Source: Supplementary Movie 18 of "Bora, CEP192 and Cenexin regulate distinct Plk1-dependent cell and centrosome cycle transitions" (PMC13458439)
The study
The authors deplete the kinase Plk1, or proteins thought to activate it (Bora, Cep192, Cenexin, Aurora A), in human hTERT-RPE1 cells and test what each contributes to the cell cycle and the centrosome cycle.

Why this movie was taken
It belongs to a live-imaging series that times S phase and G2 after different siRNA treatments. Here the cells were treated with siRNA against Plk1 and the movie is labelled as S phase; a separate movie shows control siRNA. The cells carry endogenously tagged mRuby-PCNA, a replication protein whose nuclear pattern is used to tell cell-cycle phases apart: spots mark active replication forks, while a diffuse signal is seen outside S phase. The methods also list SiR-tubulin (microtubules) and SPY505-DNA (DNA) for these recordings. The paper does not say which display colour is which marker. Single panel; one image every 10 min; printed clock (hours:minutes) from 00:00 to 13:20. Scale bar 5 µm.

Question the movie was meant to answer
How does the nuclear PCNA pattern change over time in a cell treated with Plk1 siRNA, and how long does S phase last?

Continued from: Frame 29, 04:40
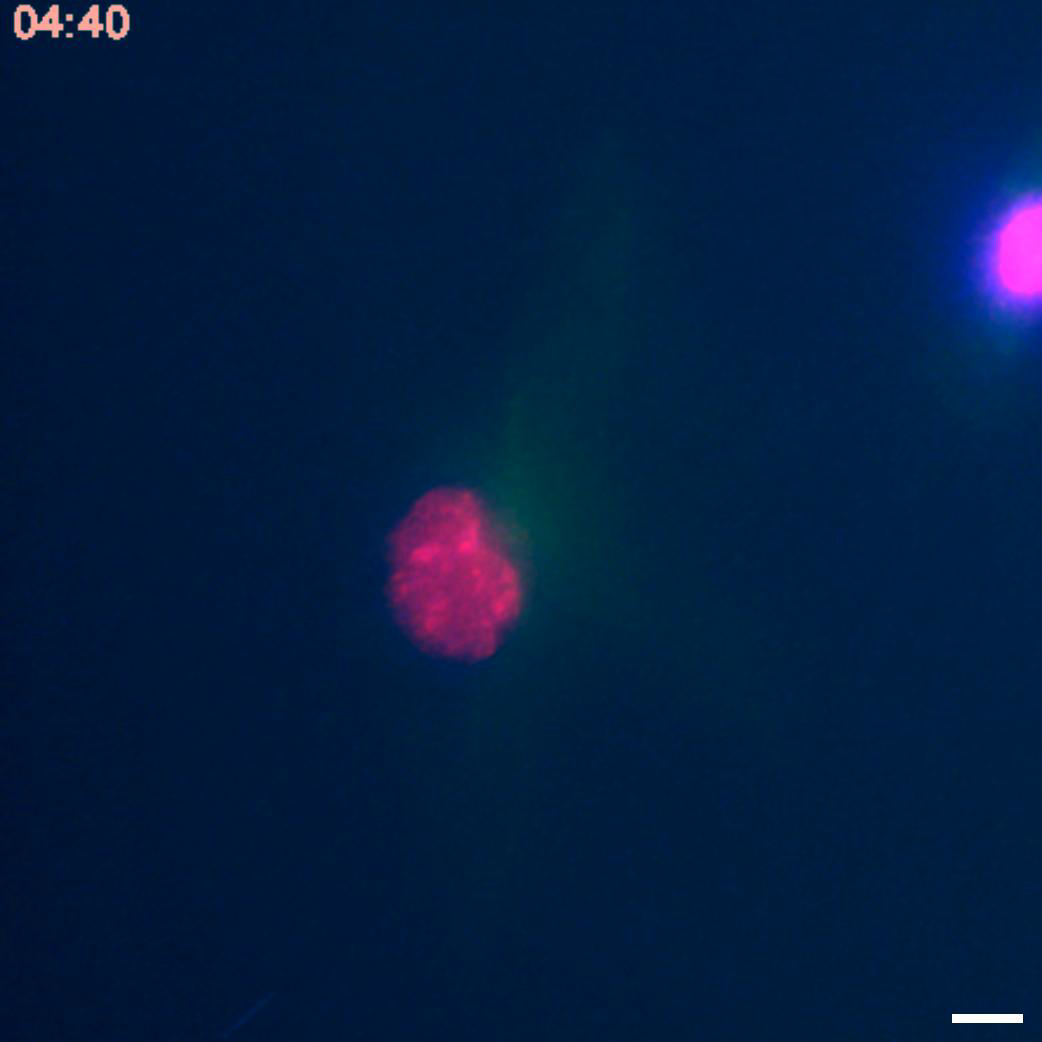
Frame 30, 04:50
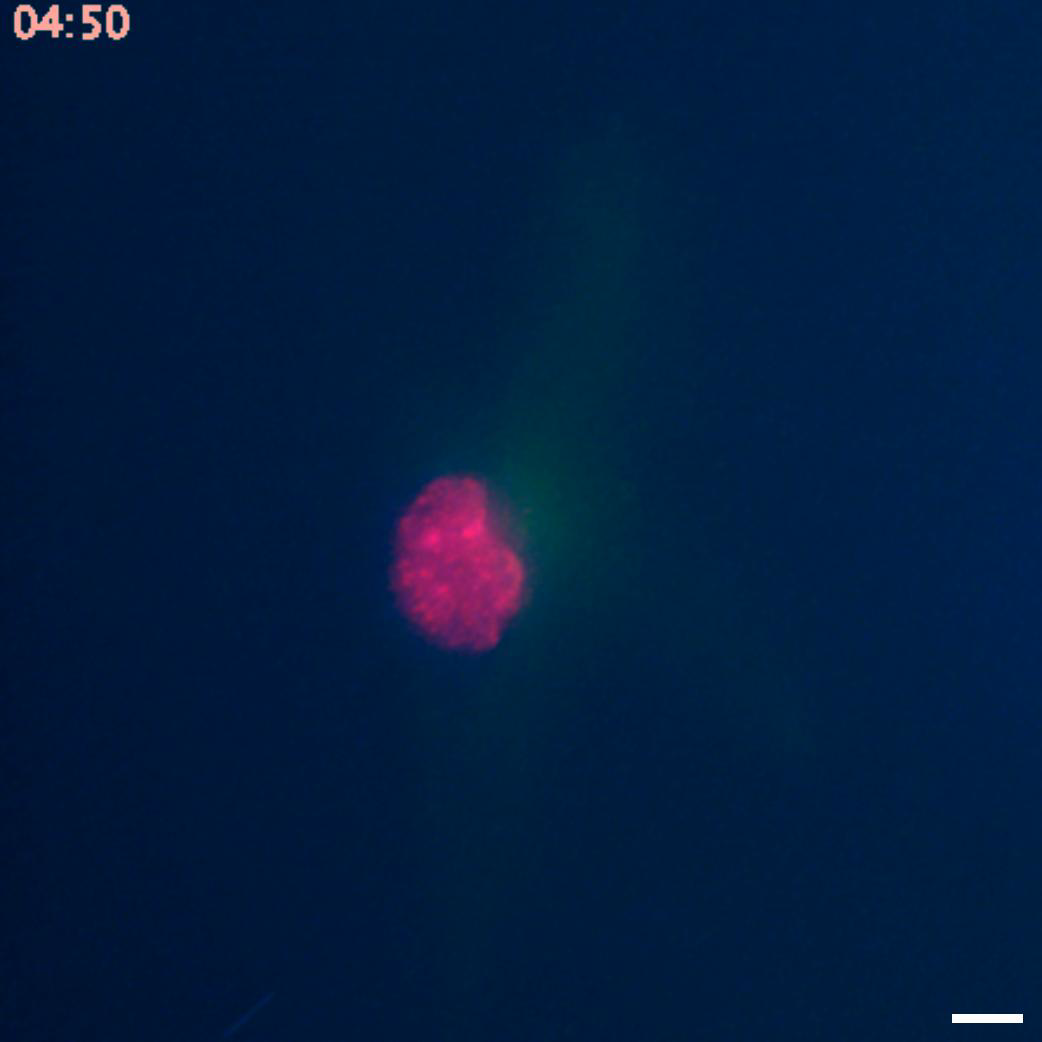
The cell keeps its clustered PCNA pattern for another frame, so the patchiness at 04:40 is less likely to be a momentary focus effect. mRuby-PCNA stays concentrated in two compact clusters, one at the indentation and one across from it in the same half of the nucleus, each about 1.5 times brighter than the rest. Both still coincide with the DNA-bright spots, which carried little extra PCNA early in the recording, so clamps have probably been loaded in or beside this dense chromatin. The cluster along the tubulin-facing margin is weaker, while smaller spots remain scattered through the nucleus. This supports ongoing S phase; there is still no perinuclear or perinucleolar mid-S pattern, nor the few large foci of late S.

The nucleus shifts by less than 1 µm with its size unchanged, and its notch still faces the densest tubulin. Weak nuclear signal fills part of the notch, so some of the nucleus may lie out of focus there rather than being truly indented.

The bright body is gone from view, as expected for drifting debris, and the cell shows no visible response.

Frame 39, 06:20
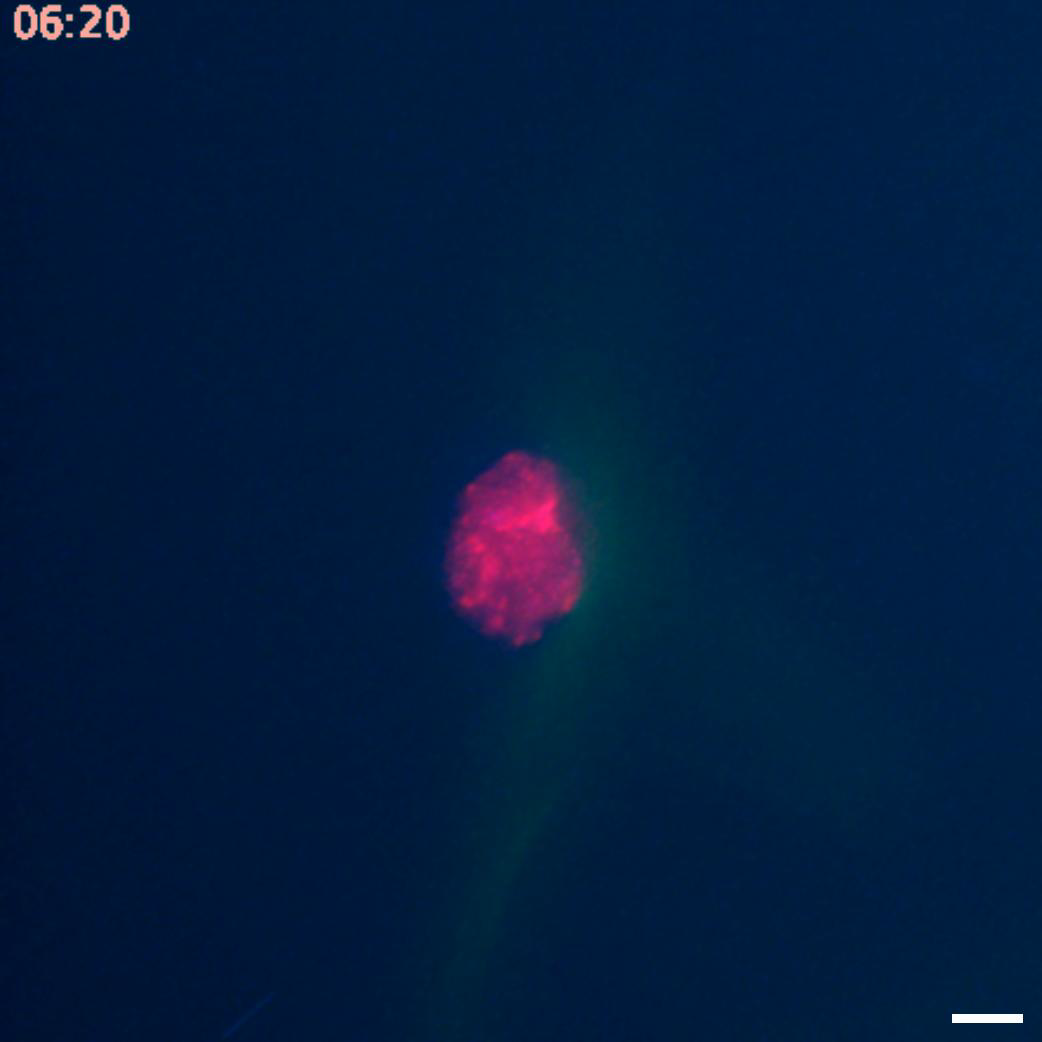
The cell is probably moving from early into mid S phase. Its mRuby-PCNA clusters coarsen and spread toward the nuclear margin, while much of the interior keeps a dimmer, finer grain. By 05:40 the two clusters near the notch begin to join, and patches appear along the rim away from the densest tubulin; by 06:20 more line the nuclear end opposite the band. This fits replication shifting to later-firing chromatin near the envelope, and it further weakens the late-G1 reading. The joined band ends at the notch, though, so a fold could add to its brightness. Replication is evidently progressing after Plk1 siRNA, although without the control its rate cannot be judged.

The nucleus lengthens from about 12.5 to nearly 14 µm at similar width, and moves about 4 µm toward the tubulin-rich side, mostly between 05:00 and 05:20 and after 06:00. One tubulin arm fades while the opposite one strengthens, so the cell is probably reorienting its microtubules and protrusions.

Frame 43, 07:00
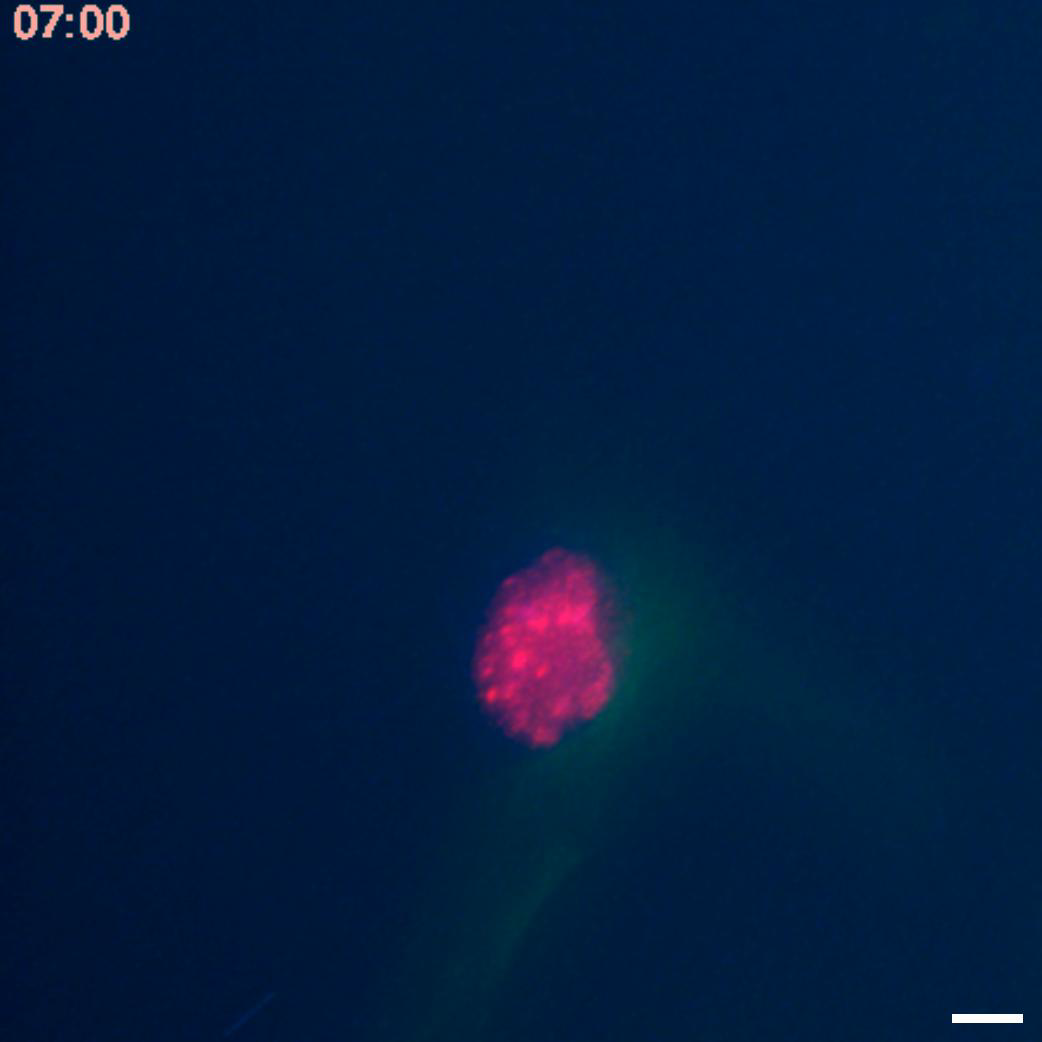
The cell is progressing further into probable mid S phase, with mRuby-PCNA concentrating into more discrete foci. A bright focus at the rim away from the densest tubulin stands out from 06:40 and persists. Interior foci sharpen by 06:50, the largest about 1 µm across by 07:00, while finer grain remains between them. The joined band near the notch loses its dominance and breaks into clusters, so it was probably not only a nuclear fold. Forks clustering in later-replicating chromatin would explain this, though better focus may add contrast. Interior foci cannot be assigned to nucleolar borders here, and the pattern is still too numerous and mixed for late S.

The nucleus, still about 14 by 10 µm, moves roughly 7 µm along its long axis toward the persistent tubulin arm. Steps of 1 to 1.5 µm give way to about 3.5 µm in the last 10 min. The opposite arm fades as the dense tubulin travels alongside, consistent with rear retraction and renewed migration while replication continues.

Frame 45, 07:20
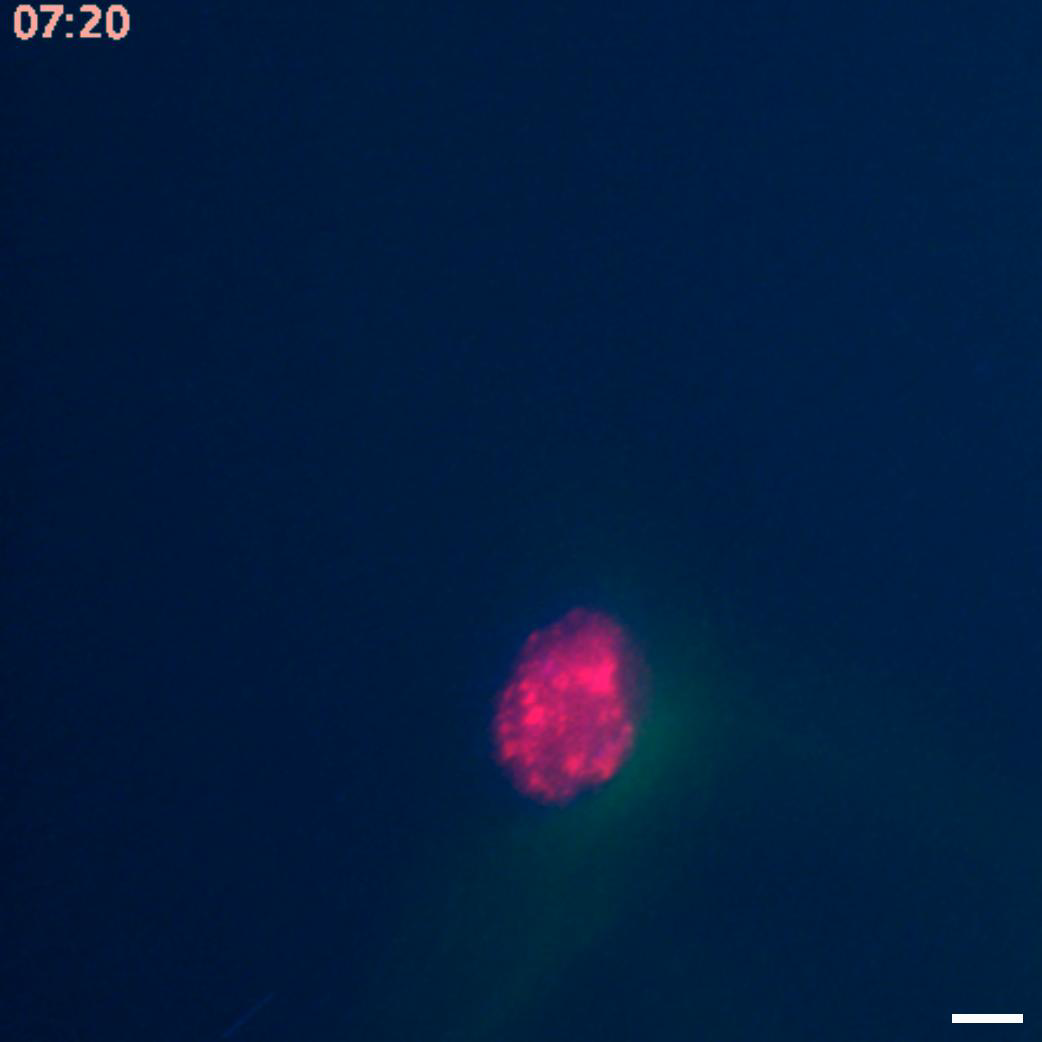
The cell stays in probable mid S phase, with forks still grouped in clusters while much of the nuclear interior between them is dimmer. The mRuby-PCNA patch by the notch becomes compact and again the brightest by 07:10, and stays so at 07:20. Its loss of dominance at 07:00 was therefore temporary, and a nuclear fold or thicker region remains a possible contributor. Across from it, the large interior focus persists as part of a cluster, and smaller foci still line the margin, especially toward the leading end. They are too numerous for late S, so replication is not visibly nearing completion.

The nucleus, still about 14 by 10 µm, advances another 4 to 5 µm, slowing from roughly 3 to under 2 µm per 10 min. The densest tubulin shifts slightly toward its leading end and the forward arm broadens, while the opposite arm fades further. This fits a probable centrosome leading the nucleus as microtubules fill a broadening protrusion, though the cell edge remains unclear.

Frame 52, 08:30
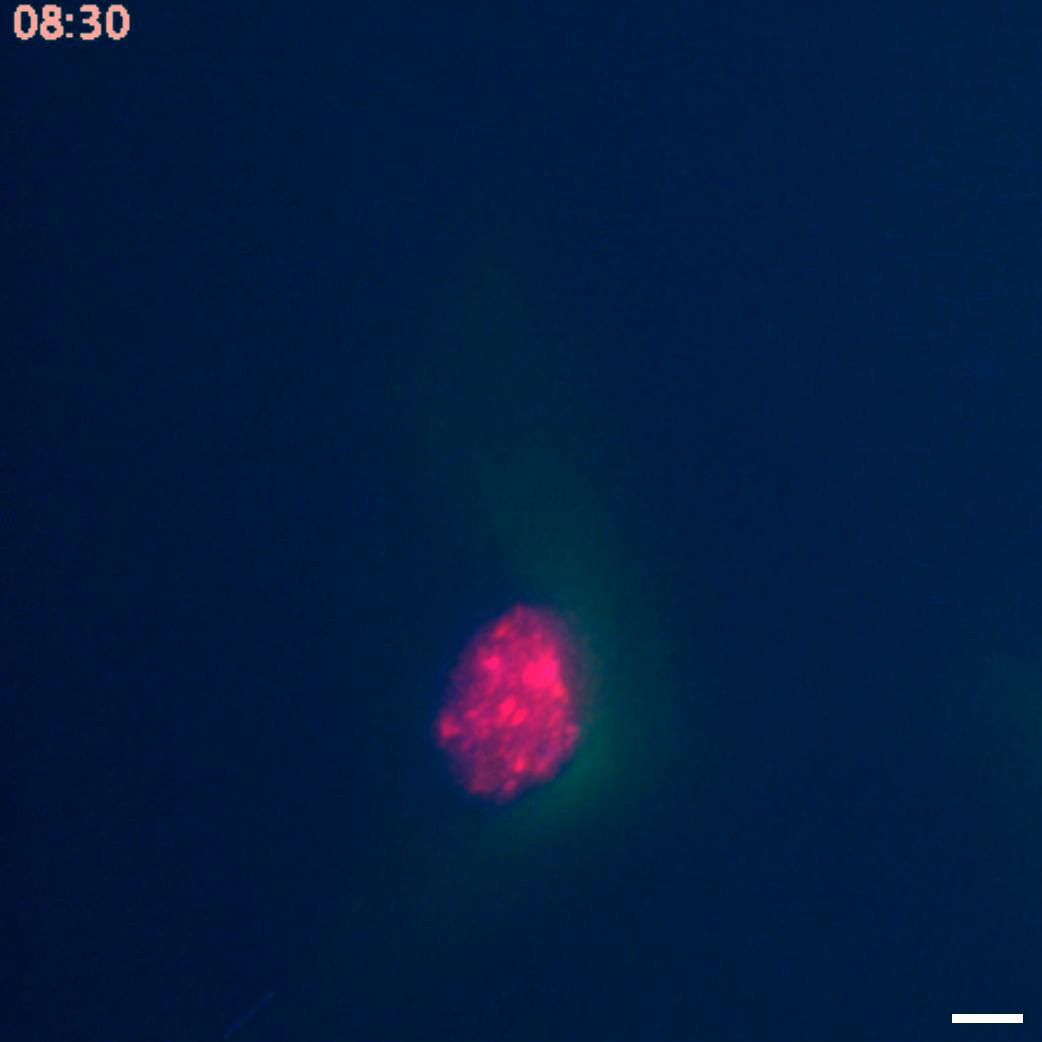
The cell is progressing through probable mid S phase, and its forks are gathering into fewer, larger clusters. From 08:10, and more clearly at 08:20 to 08:30, mRuby-PCNA foci stand out in the nuclear interior, at the end away from the former leading side, and at the margin opposite the densest tubulin. The patch by the notch persists as a compact mass about 2 µm across. A paired central focus, with a dimmer gap between its halves, could mark replication around a small nucleolus or heterochromatin domain, but this is a guess. Many finer foci remain, so late S is approaching at most. Clustered foci have lasted almost 4 h, a minimum for S phase because its start was not seen.

The nucleus, still about 14 by 10 µm, stops advancing by about 07:40. It then drifts sideways roughly 4 µm in all and slightly backward, with the dense tubulin alongside. From about 07:40 an arm extends on the opposite side, while the forward tubulin arm tapers to a thin tail and fades, so the cell is probably reversing its polarity without interrupting replication.

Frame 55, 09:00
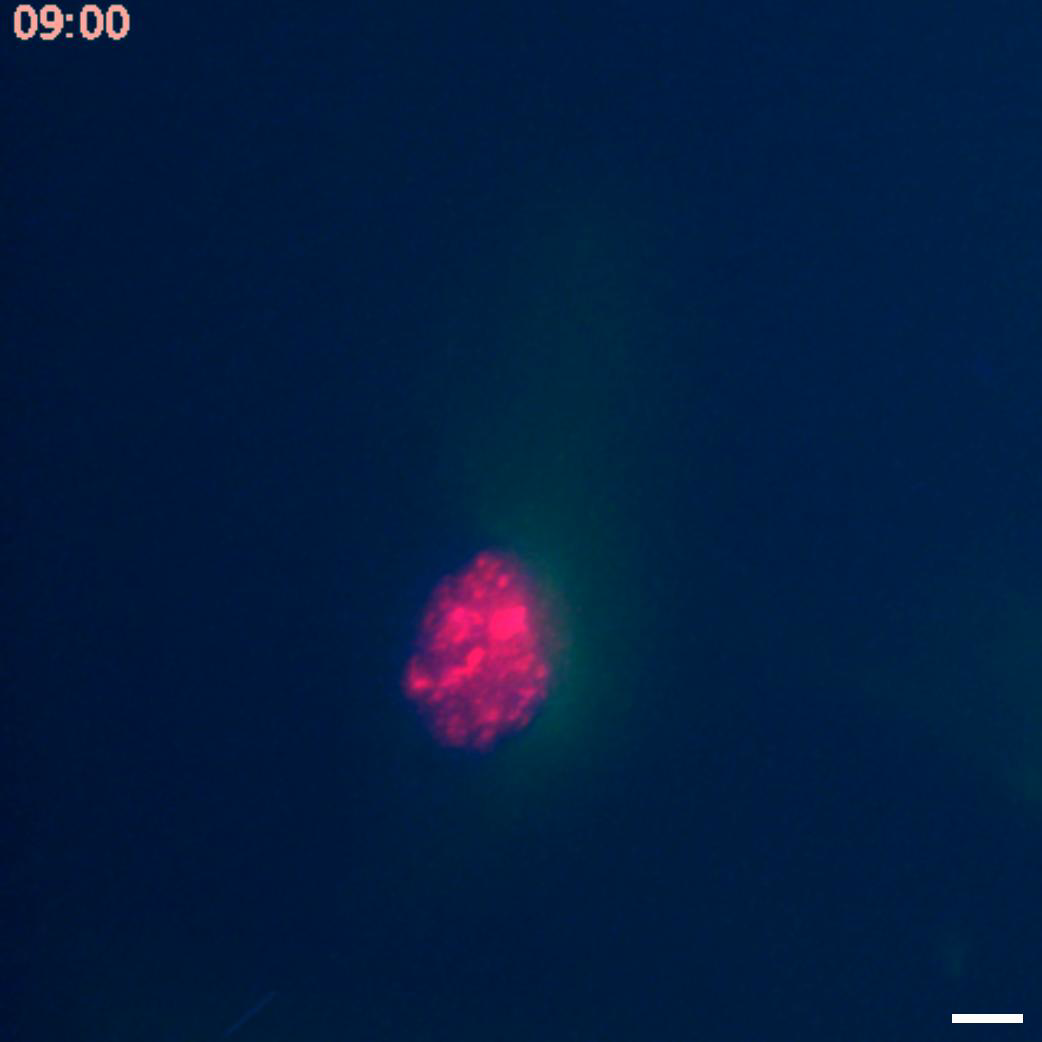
The cell moves deeper into probable mid S phase, perhaps approaching late S, as its active forks become concentrated in larger domains. By 09:00 mRuby-PCNA fills a compact mass about 2.5 µm across by the former notch, a broader cluster opposite it, and a chain of foci from the nuclear centre to the rim away from the densest tubulin. Neighbouring late-replicating domains firing together could produce this chain. The central pair has become one elongated focus without its dim gap, which weakens my guess that it surrounded a nucleolus. Many small foci persist, especially at the two ends, so replication is not nearly finished. Clustered foci have now lasted about 4 h 20 min.

The nucleus, still about 14 by 10 µm, moves roughly 4 µm, mainly toward the arm that began extending at about 07:40, in steps of 1 to 2 µm. The densest tubulin shifts along its flank toward that end while the opposite arm fades. This supports the polarity reversal, with microtubules and probably the centrosome reorienting as the nucleus follows. A neighbouring cell's tubulin now spreads as a fan at the field edge, without visible contact.

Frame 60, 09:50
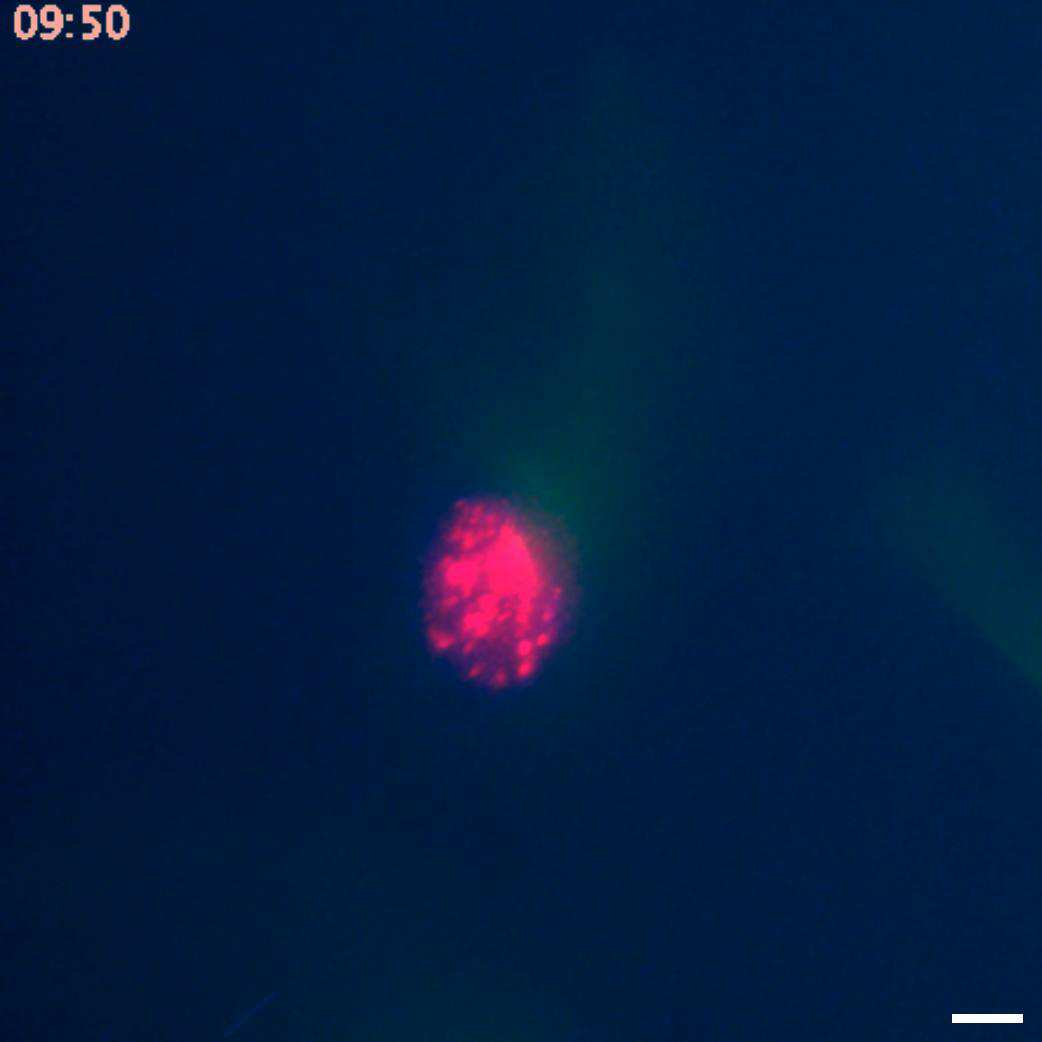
The cell is probably passing from mid into late S phase, as replication concentrates in large domains while the chromatin between them dims. The compact mRuby-PCNA mass by the former notch grows from about 2.5 µm into a wedge roughly 5 µm long and nearly merges with the cluster opposite. Toward the trailing end, foci become coarser and better separated, especially along the margin. Late-firing heterochromatin would explain this. Because RPE1 cells are female, the mass could include the inactive X replicating as a block, but that is a guess; nuclear thickness or display saturation could exaggerate its size. Many foci remain, so S phase is not ending yet, with clustered foci now lasting at least 5 h 10 min.

The nucleus keeps its size, turns its long axis by about 15° between 09:00 and 09:20, and advances about 4 µm in steady steps near 1 µm per 10 min. The densest tubulin moves from its flank to its leading end and the trailing signal fades, so the polarity reversal looks complete. The neighbouring cell's tubulin fan, already at the field edge, narrows into a process, and a second faint tubulin-containing body appears behind the tracked cell; neither visibly touches it.

